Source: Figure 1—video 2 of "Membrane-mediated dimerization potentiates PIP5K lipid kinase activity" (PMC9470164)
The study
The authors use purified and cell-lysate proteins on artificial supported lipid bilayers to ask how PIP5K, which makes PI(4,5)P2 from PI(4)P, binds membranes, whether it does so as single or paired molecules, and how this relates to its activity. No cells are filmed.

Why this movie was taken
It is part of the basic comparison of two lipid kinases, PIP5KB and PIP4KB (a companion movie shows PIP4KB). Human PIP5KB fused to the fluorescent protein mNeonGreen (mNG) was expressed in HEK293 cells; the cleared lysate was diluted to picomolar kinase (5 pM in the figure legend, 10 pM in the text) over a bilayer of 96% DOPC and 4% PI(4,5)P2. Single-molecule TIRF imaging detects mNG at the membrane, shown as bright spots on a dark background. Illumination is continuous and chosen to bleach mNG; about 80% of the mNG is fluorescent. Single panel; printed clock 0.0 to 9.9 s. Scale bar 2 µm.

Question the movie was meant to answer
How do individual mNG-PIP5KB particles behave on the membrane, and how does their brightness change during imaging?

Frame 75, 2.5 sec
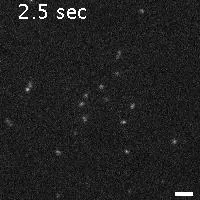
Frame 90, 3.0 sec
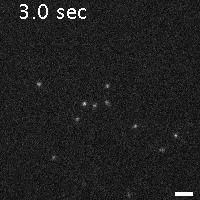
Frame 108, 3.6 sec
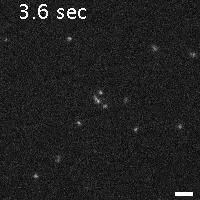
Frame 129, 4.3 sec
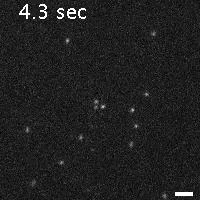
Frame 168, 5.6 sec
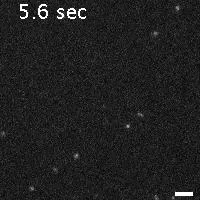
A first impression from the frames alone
Kinases linger at one fixed patch: two cluster members almost stop while the usual PIP5KB keeps diffusing. Frames: from about 3.0 s several particles draw into this patch. Two sit about 1 µm apart from 4.3 to 5.1 s and each moves only about 0.1 to 0.3 µm, judged by eye. After an apparent 0.6 µm excursion at 5.3 s, light returns at 5.6 and 5.9 s within roughly 0.2 µm of the right-hand position. A particle can be placed along that same line from about 3.1 to 5.9 s. Comparison: the notes' diffusion of about 0.25 µm²/s predicts roughly 0.9 µm rms in 0.8 s and 1.7 µm in 2.8 s, so the members are slower or more confined than average. The notes treat the cluster as passing neighbours and do not consider that the place could be holding them. Inference: a small PI(4,5)P2-rich area, a bilayer defect or a point on the glass may slow kinases one after another, or transient kinase contacts may do so. The patch is empty after about 6.1 s, so a permanent trap is not shown. A slow chance run chosen after viewing, or track swaps inside the cluster, remain possible.

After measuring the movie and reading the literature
Kinases loitering together: probably chance, strong trap excluded
In one event in one movie, a few membrane-bound kinase molecules stay near one spot for about two to three seconds while still taking near-normal steps; this excludes strong slowing at that spot and is most likely a chance meeting, although a mild local slowing cannot be ruled out.

On a bilayer with 4% PI(4,5)P2, picomolar PIP5KB should sit as isolated monomers diffusing freely. The first reader saw several gather near the field centre and two "almost stop", and proposed that the place might be holding them. This is one event in one movie.

The gathering is real. Spots converge from 3.0 s, overlap at 3.4-4.2 s, then resolve as two neighbours. Between 4.3 and 5.1 s they end 0.25 and 0.17 µm from where they began, and each has a 0.8-s run in the slowest 1-2% of windows. But they did not stop: their 0.1-s steps have rms 0.24 µm against 0.30 µm elsewhere, not a significant difference for that interval. One particle held from 3.1 to 5.9 s is not supported, because earlier identities pass through merged spots and the right-hand track begins at 4.0 s.

Evidence against pure chance comes first. In simulations matched to the movie's own step size, the observed crowding was reached in 2 of 60 movies, and two neighbours this slow together in 0 of 60 at the original setting, 0-10 of 60 across settings. Steps over the whole event are short, with a squared-step ratio of 0.70 (0.49-0.95) and p=0.029 uncorrected. All these tests were shaped after seeing the event. Shuffling the real tracks, which keeps each track's own mobility, matches the crowding in about 15% of cases.

What would a slow place look like? With three molecules planted together, free diffusion matched the crowding in 14 of 30 movies, two-fold slowing in 16 of 30, so the crowding mainly reflects the meeting. Four-fold slowing gave step ratios of 0.26-0.58, below the observed 0.72 by the same pipeline, and is excluded. Two-fold slowing (median 0.62) fits about as well as none (median 0.97, 0.70 or less in 2 of 30), and cannot be ruled out.

The two kinases are not bound to each other in the slow interval: about 1 µm apart, each of single-molecule brightness. Afterwards the patch is not visited, so persistence is untestable. Three other movies show no over-occupied spot.

The paper pools step sizes (Fig 1J), assigns slow zones at high density to dimerization (Fig 2D) and removes immobile particles; I found no mobility map. That a random walk can mimic confinement is in print, and PI(4,5)P2 did not cluster in a comparable bilayer. I commit to a chance meeting at about 70%, with mild local slowing at about 17%. The cause itself was not tested.

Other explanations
1. Mild, short-lived slow area (PI(4,5)P2-rich patch, defect, glass contact), about 17%. For: the same-pipeline step ratio is 0.72; three planted molecules with no slowing give ≤0.70 in 2 of 30 movies, with two-fold slowing in 19 of 30 (median 0.62, 5-95% 0.45-0.97), so mild slowing fits. Occupancy 2 of 60 in the matched null. Against: four-fold slowing gives ratios 0.26-0.58, below the observed 0.72, and ≤0.70 in 30 of 30, so a strong slow zone is excluded over the event. Two-fold slowing hardly raises the simultaneous slowness (1 of 30 at the original setting) or occupancy (16 of 30 against 14 of 30 without slowing), so neither favours it much over three free neighbours. At 4.3-5.1 s alone, slowing up to about 2.6-fold stays within the interval. Only 4 patch steps from one track before 2.9 s (rms 0.32 µm) and none after 5.9 s, so a lasting trap is neither shown nor well tested. A lipid-only patch lasting seconds is unlikely: PI(4,5)P2 diffused at about 5 µm²/s without clustering in a comparable bilayer (PMC7048775).
2. Transient kinase contacts or dimers, about 8%. For: dimerization on membranes is seen at 100 pM (Fig 4J); spots overlap at 3.4-4.2 s, where the ratio is lowest (0.60, CI 0.37-0.88). Against: at 4.3-5.1 s both are resolved, about 1 µm apart, each at single-molecule flux (1150-1730, median 1290), so not bound to each other. A dark (~20%) partner would be unseen.
3. Track swaps and merged spots shortening steps: a likely contributor at 2.9-4.2 s. But planted crowding without slowing gave a median ratio of 0.97, so it is not a strong general bias.

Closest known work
Nearest: PMC9470164 (source, opened): slow and fast states within a PIP5KB track, but with nanomolar dark kinase and attributed to dimerization, not a place. Statistical precedent: PMC3337278 (APM_GUI, opened): "A random walk can temporarily mimic confinement", discounted with Saxton's formula. PMC13056362 (aTrack, opened): confinement needs longer tracks and multiple-testing correction. PMC7048775 (PTEN on PI(4,5)P2 bilayers, opened): uniform PI(4,5)P2, no autonomous clusters, two protein mobility states; different protein. PMC11405805 (PIP5K follow-up, opened by keyword): same tracking, immobile particles removed; no spatial map in passages read. PMC11957375 (abstract opening only): lipid mobility heterogeneity on colloid supports. PMC2952625: opened, only the title returned. Left as new: nothing established; only the untested possibility of mild position-dependent slowing of picomolar PIP5KB.

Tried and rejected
A strong slow zone (four-fold). Planted zones in a check had a wrap-around bug and are not used; those in a check were rarely visited, so carried no power; both replaced by a check, where molecules were planted inside. A check shows the limits: occupancy barely separates no slowing from two-fold (14 against 16 of 30) but responds to four-fold (26 of 30). The a check null (D=0.25) moved too little (squared step 0.071 against 0.087 µm²) and flattered chance; the matched D=0.30 null in a check is less favourable to chance and is reported first. The idealised power figures of a check assume clean Brownian steps. My D (0.28) exceeds the paper's 0.19; motion blur and linking may contribute, not resolved. An immobile particle was sought: the 97-frame track travels about 2.8 µm, so it is not one.

